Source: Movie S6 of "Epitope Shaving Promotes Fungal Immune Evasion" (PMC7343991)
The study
The authors grow the fungus C. albicans with or without lactate, a signal made by the host and its microbiota, and study its cell surface β-1,3-glucan, secreted exoglucanase (a glucan-cutting enzyme) and interactions with immune cells.

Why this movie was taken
It belongs to a test of an exoglucanase inhibitor, castanospermine. Wild-type yeast (SC5314) were grown in glucose plus lactate with 1 µM castanospermine, killed with thimerosal, and mixed with mouse bone marrow-derived macrophages at 3 yeast per macrophage. The frames are a single greyscale transmitted-light view with no fluorescent marker, clock or scale bar. Imaging was on a spinning disk microscope, stated as every 2 min for the first 2 h; the file has only 45 frames, so its exact time span is unsure. The captions of Movies S5 and S6 name the same treatment, so how the two differ is unclear.

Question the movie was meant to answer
Do macrophages contact and engulf yeast grown this way, and if so when, and how many per macrophage?

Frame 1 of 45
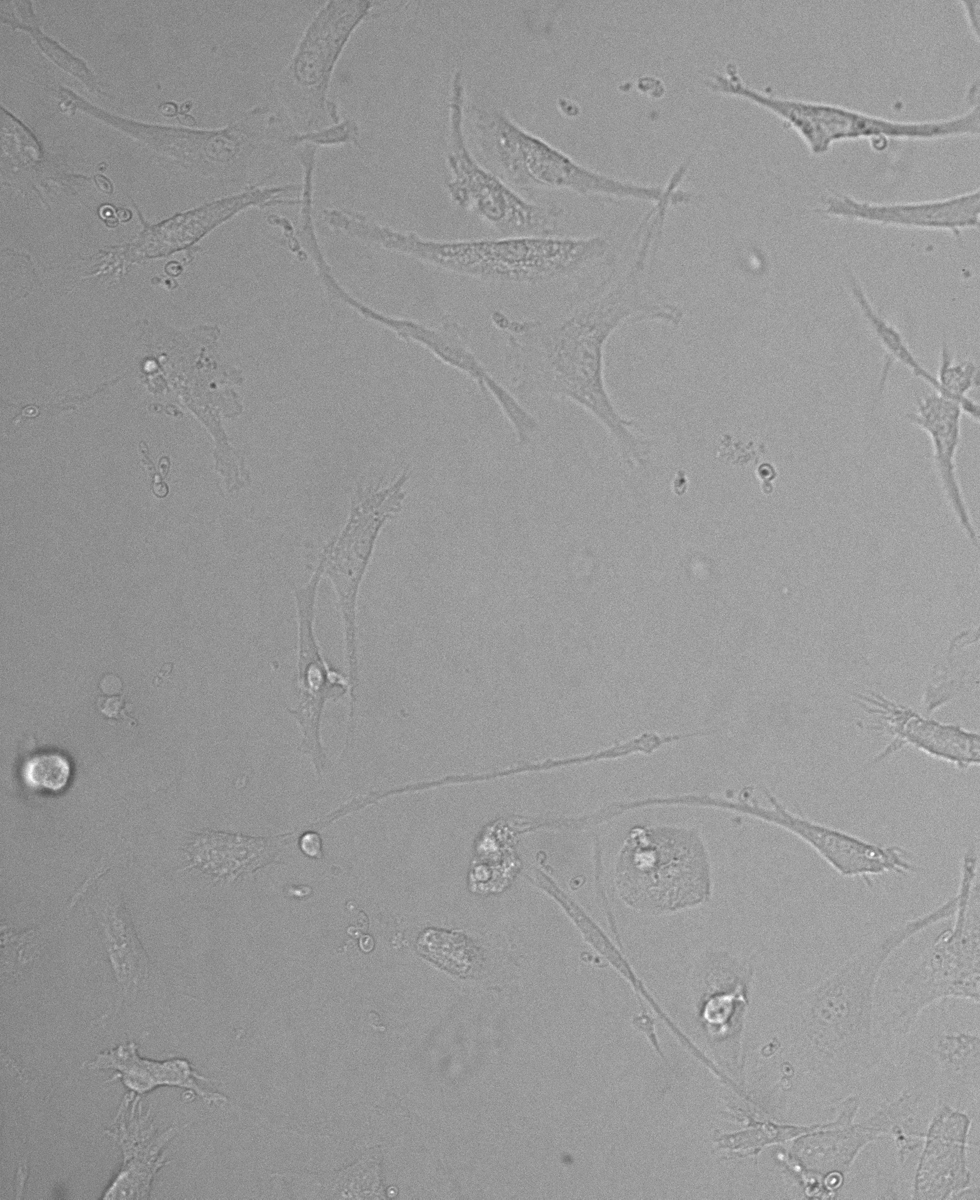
Mouse bone marrow-derived macrophages share the dish with dead C. albicans yeast, and the test is whether they find and engulf them. In other work, macrophages recognise yeast β-1,3-glucan through Dectin-1, which triggers actin to push membrane around the particle and close it into a phagosome. Lactate-grown cells can hide this glucan, and secreted exoglucanase is thought to help by trimming exposed chains. Castanospermine during growth should therefore leave more glucan exposed and favour uptake, though nothing here reports glucan directly. Because thimerosal has killed the yeast, they cannot bud further or form hyphae, so capture depends on the macrophages' reach and on chance contact.

The macrophages are attached and mostly polarised: many are spindle-shaped with long, thin processes, while others are spread flat with broad edges or fringed ends. Many yeast, some still joined to buds, lie free between them. In the close-up, a budded yeast sits out of reach in a cell-free gap, while another touches the margin of an elongated macrophage. A few macrophages already carry bright, rounded bodies, possibly yeast engulfed before filming, but one frame cannot separate ingested yeast from yeast lying on top or from vacuoles. Contact has begun; uptake is not yet established.

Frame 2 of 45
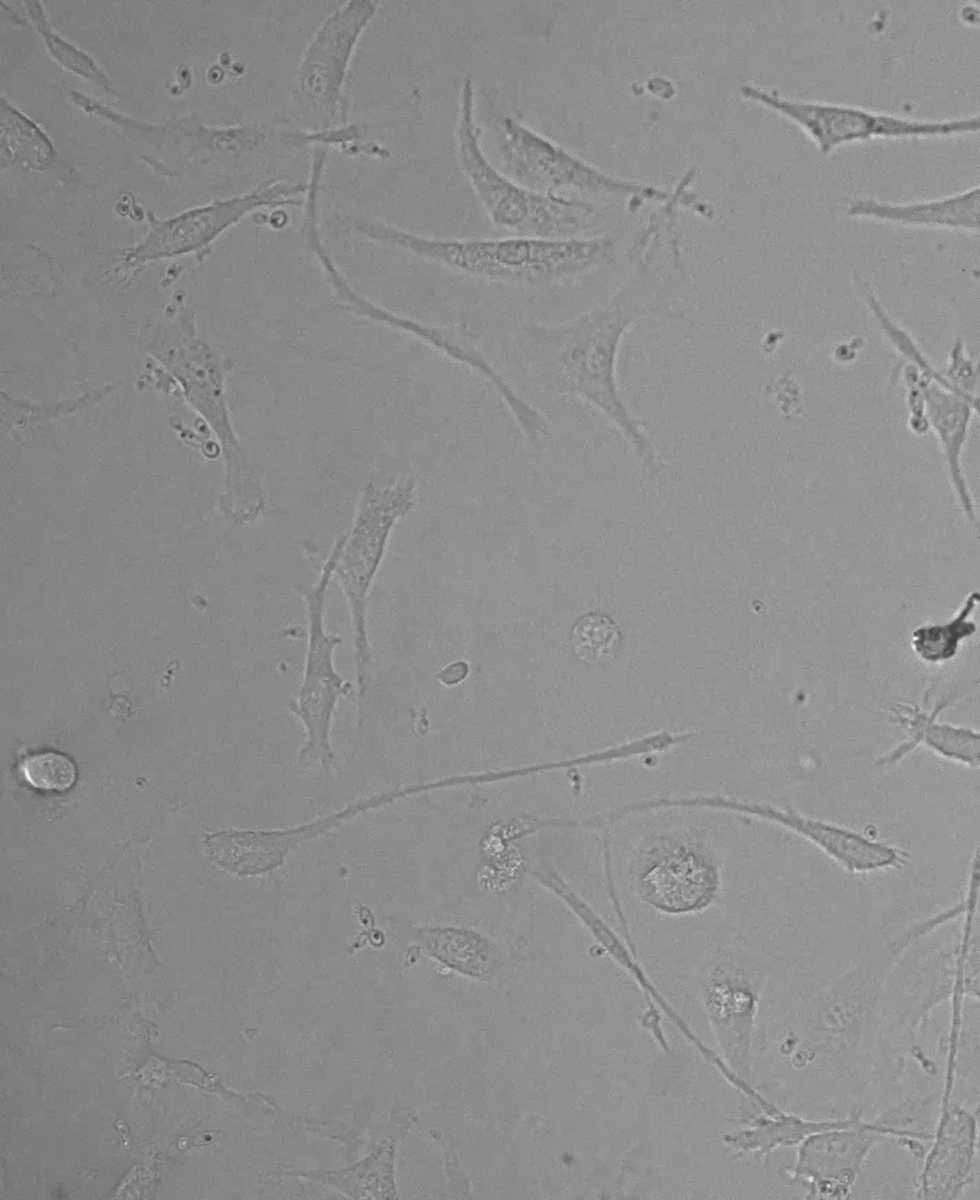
Yeast are reaching macrophages faster than macrophages are visibly engulfing them. A string of yeast now lines the edge of the ruffled macrophage that had yeast lying free nearby, and that cell has become more elongated. Another row has appeared against a branched macrophage across the field, where none lay before. Dead yeast cannot move themselves, so settling and fluid drift probably bring many of them in, with macrophage reach adding to the encounters. None shows a clear membrane cup or closed phagosome, so this is contact or binding at most.

The broad, flat macrophage has drawn in its margin and become compact and granular, probably by actomyosin contraction as its adhesions released, though early detachment or injury is possible. Its bright bodies, and those in the paired spindle cells, are no longer distinct. That weakens my earlier suggestion of yeast engulfed before filming; loose material or a focus change fits better.

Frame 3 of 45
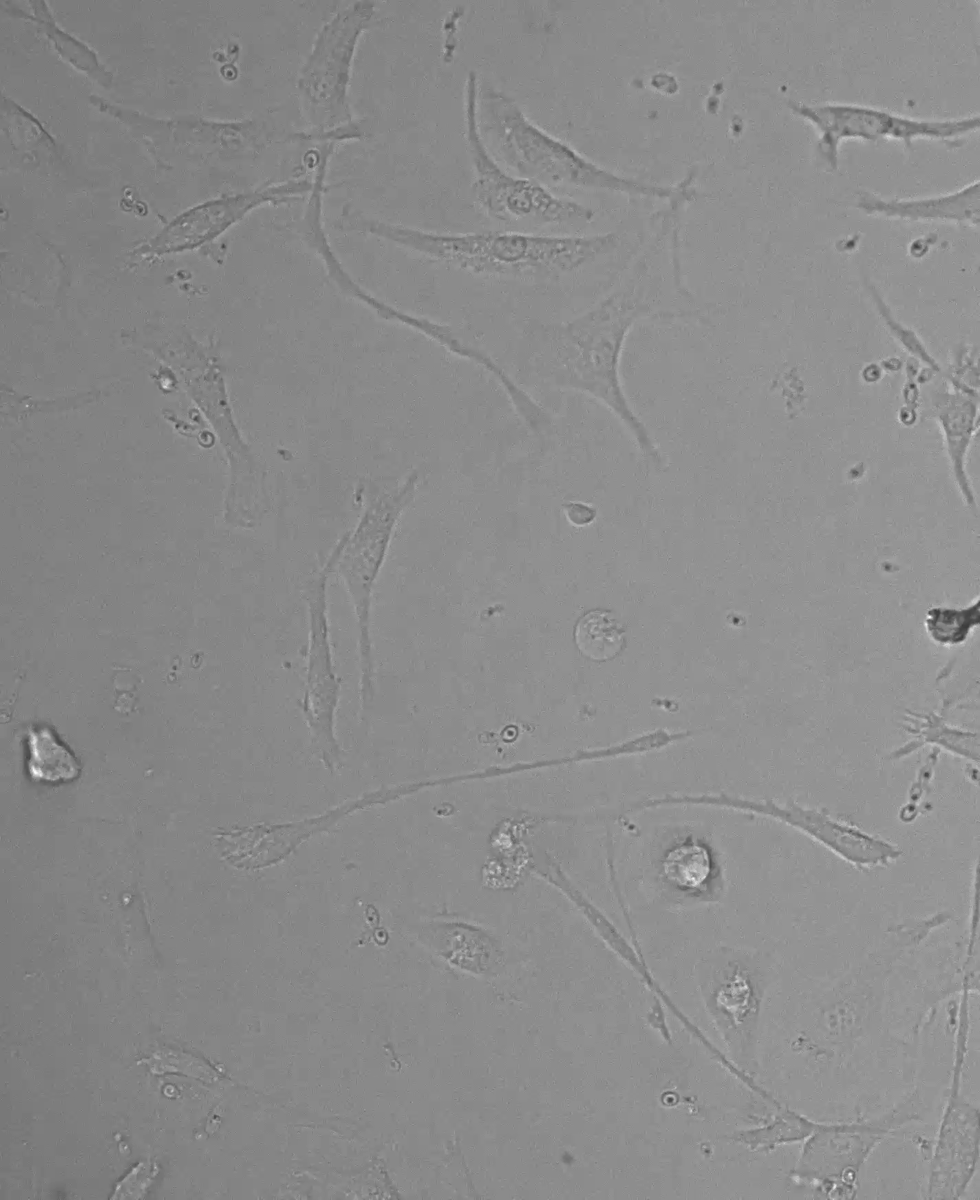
Early contacts are sorting into ones that hold and ones that fail. The yeast string stays along the ruffled macrophage, and several yeast remain clustered at the branched macrophage, though rearranged. Elsewhere, free yeast have changed places, so these groups are probably held by adhesion, plausibly through glucan or mannan receptors. By contrast, the yeast beside the long macrophage with the fringed tip is gone, with no matching body inside that cell; it probably drifted off. A new chain of yeast lies against or just below the macrophage with finger-like processes. I see no convincing engulfment.

The long macrophage now carries small projections along its side, suggesting active actin at its margin even without a bound yeast. The rounded, granular macrophage has contracted further into a compact, bright body with a faint surrounding skirt. No yeast is visibly attached to it, so detachment, stress or death fits better than phagocytosis.

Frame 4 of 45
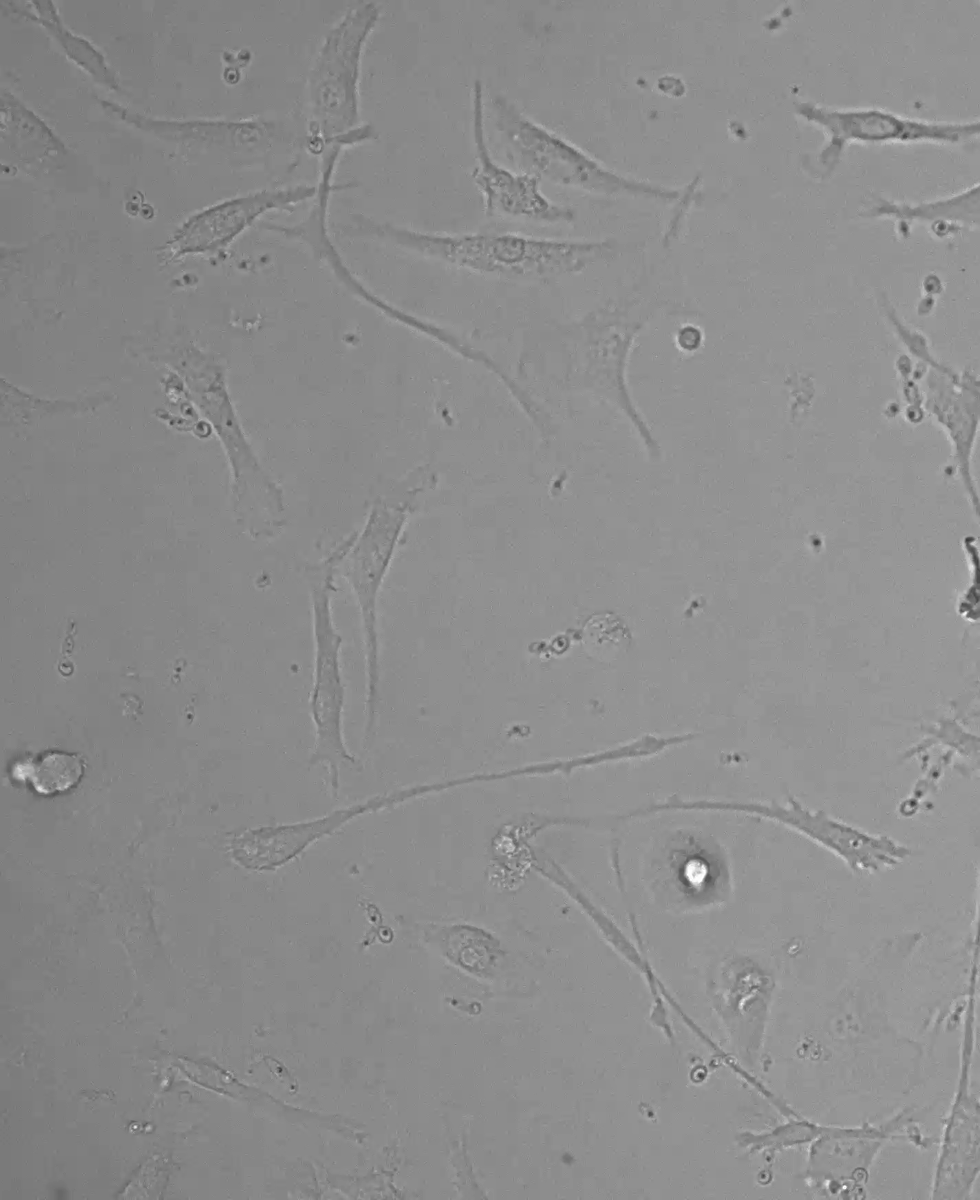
The macrophages are holding yeast and remodelling their edges, but still not visibly swallowing them. The chain beneath the macrophage with finger-like processes keeps almost the same place and orientation while free yeast nearby shift, so it is probably tethered rather than just passing. The groups at the ruffled and branched macrophages also persist. Another chain has landed across the long, thin process that runs toward the field's lower edge: its small end lies over the process and its large yeast hangs free, a fresh contact that one frame cannot show to be bound. New yeast also lie along the edge of another elongated macrophage and beside the round, granular cell.

The long macrophage has splayed its fringed end into broader, finger-like protrusions, probably through local actin assembly. With no yeast there, this looks like probing or migration, and the small round body inside could be a vesicle. The contracted macrophage now has a smaller, very bright core within a wider, faint skirt. It may be standing taller and focusing light, or partly respreading, so my earlier leaning toward detachment or death is less secure.

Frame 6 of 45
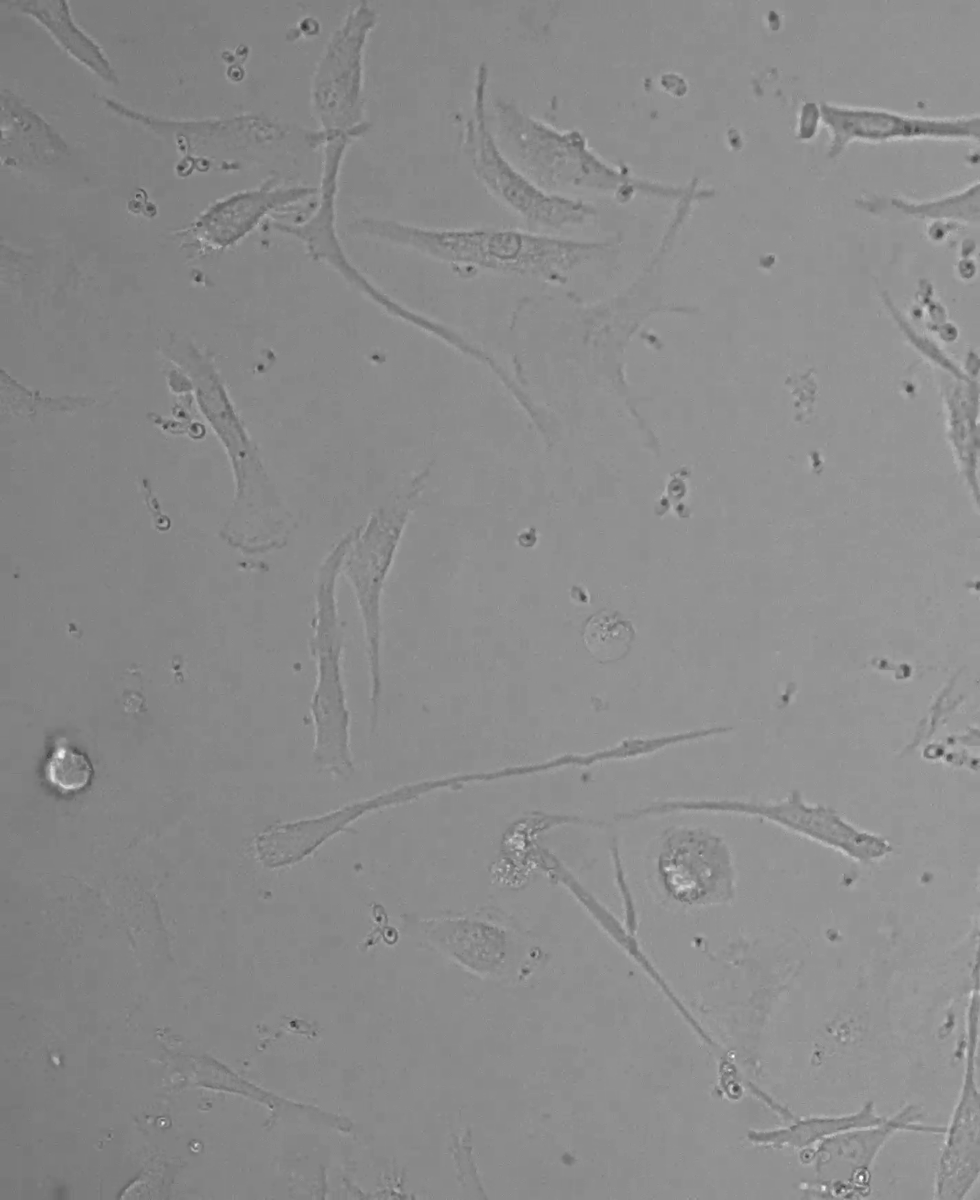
The macrophages now show their grip on yeast by moving with it. As the macrophage with finger-like processes draws back its spread edge, its yeast chain first swings round, then moves with the cell toward its body. Free yeast drift independently, so this strengthens the case for tethering, probably receptor adhesion coupled to retracting actin. The chain on the long, thin process first hangs across it, then swings to lie along it, and a gap opens in the process just there. The process may be giving way at the contact, or thinning out of view; the yeast stay with it either way. The string on the ruffled macrophage also persists. The bright, rounded body at that end has dulled into a grey lump larger than a yeast; it could be membrane, debris or prey, but no cup is clear.

The yeast beside the round, granular cell have moved away, so that contact was not firm. New yeast lie near other macrophages, but binding is untested.

The long macrophage has withdrawn its fingers into a blunt end without visible capture, consistent with probing. The contracted macrophage has lost its bright core and flattened into a broad granular disc; my detachment-or-death reading now looks wrong, and reversible rounding with respreading fits better.

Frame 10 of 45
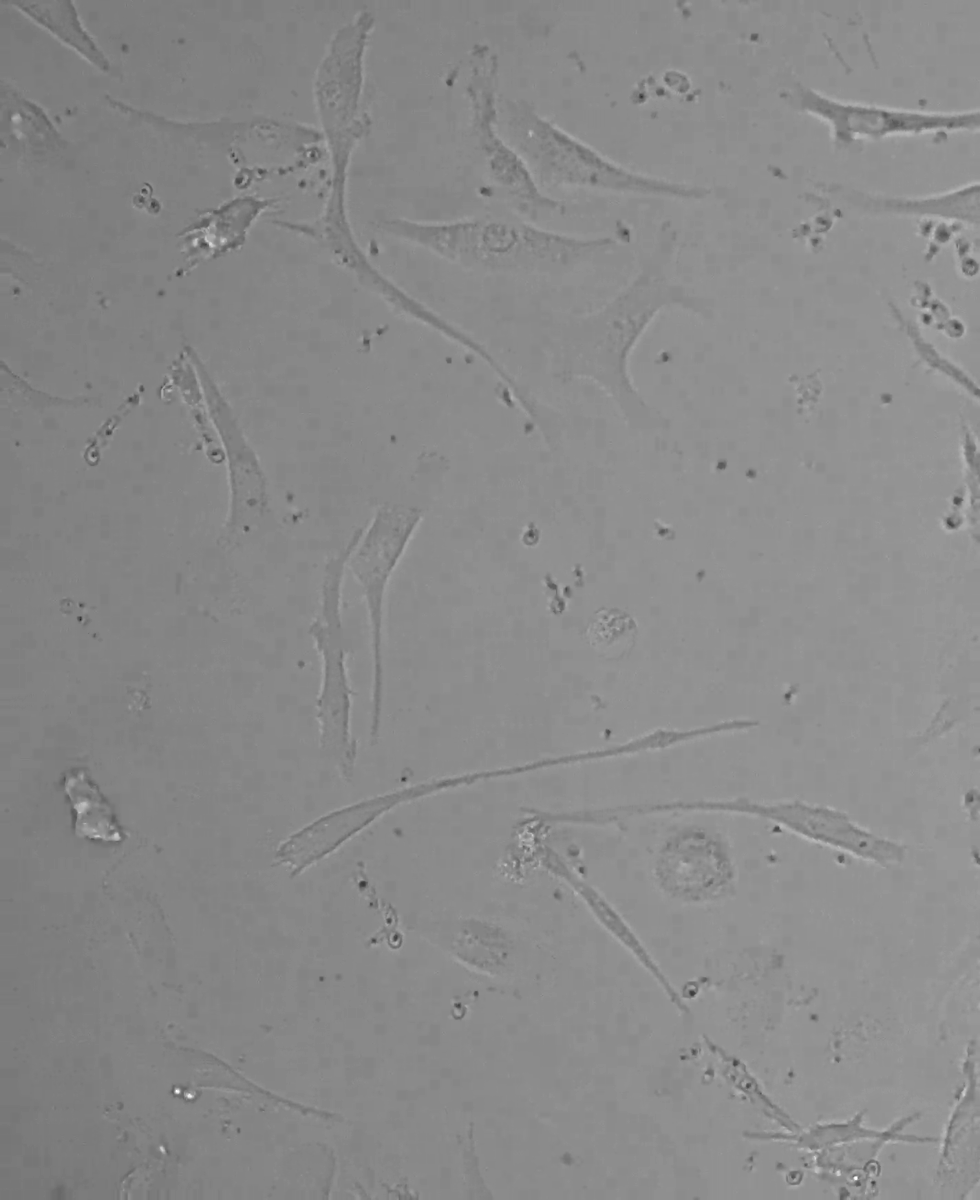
One macrophage is beginning to take in a yeast chain, the first contact here to look like more than binding. The thin process that had a gap at its yeast contact is now clearly parted. On the side toward the field's lower edge, the stub thickens beside the chain, and by the last frame its outline runs along both sides of the large yeast and its smaller partners. This is probably membrane advancing over bound prey by actin assembly, though closure is not shown. A second yeast group at the tip of the upper half moves on past it, so it was passing rather than towed. The other, side process of the same granular cell mass draws back fully.

The ruffled macrophage loses one capture and gains another. Its old cluster slides along the cell, turns and comes away toward one end, while a free chain swings parallel and stays along its side, suggesting adhesion. A broad, thin fan of membrane at its other end withdraws.

The long macrophage spreads a thin sheet from its blunt tip, and a small yeast-sized body lies on or in that sheet, then stays within the outline; it could be captured or resting on top. The bright, rounded cell blebs, becomes lobed, then elongates, probably from cortical contraction, without visible capture.

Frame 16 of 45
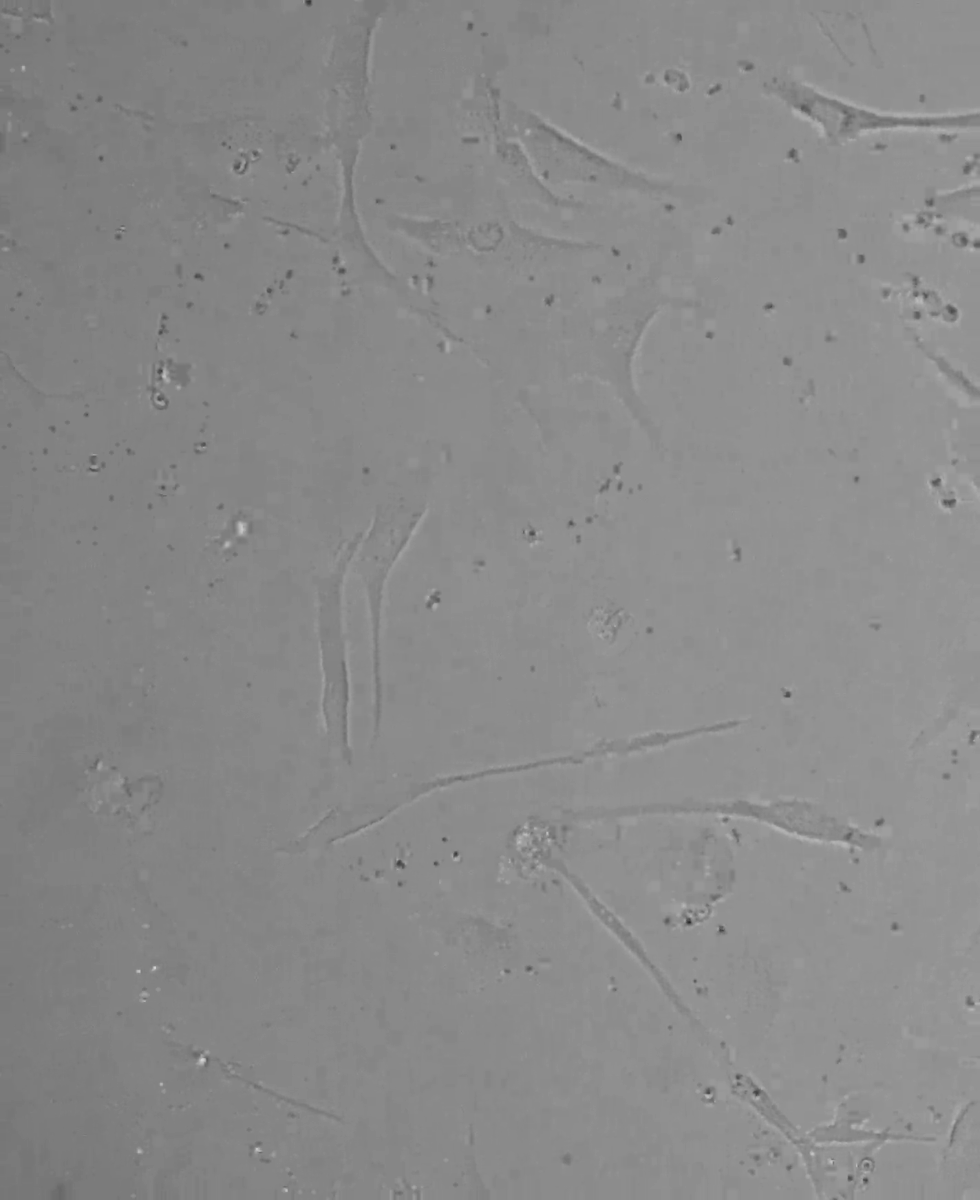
A macrophage now holds yeast inside its outline: the chain caught on the broken process is enclosed in a club-shaped swelling, with an unbroken edge around the large yeast and at least two smaller bodies. The swelling keeps them together from about frame 11 to the end of this interval, while free yeast nearby change places. Engulfment is the most likely reading, seven or eight frames after first contact, though a transmitted-light view cannot fully exclude yeast wrapped beneath or above a thin sheet.

Elsewhere, a pointed macrophage in the close-up withdraws its tip, and the yeast cluster there travels back with it frame by frame, eventually meeting a second group near the cell. This is probably adhesion coupled to retrograde actin flow and rear-edge contraction. A yeast touching the arm of the bent macrophage is gone one frame later, a failed contact. The small body in the long macrophage's tip stays within the outline throughout.

The ruffled macrophage loses its elongated outline within about three frames and leaves a small, granular, bright body at its former lower end, probably by retracting or rounding, although death is possible. Yeast stay where its upper end had been, so my claim of adhesion to this cell now looks weak. The granular disc brightens centrally, then fades as a row of yeast gathers and stays at its rim for about five frames.

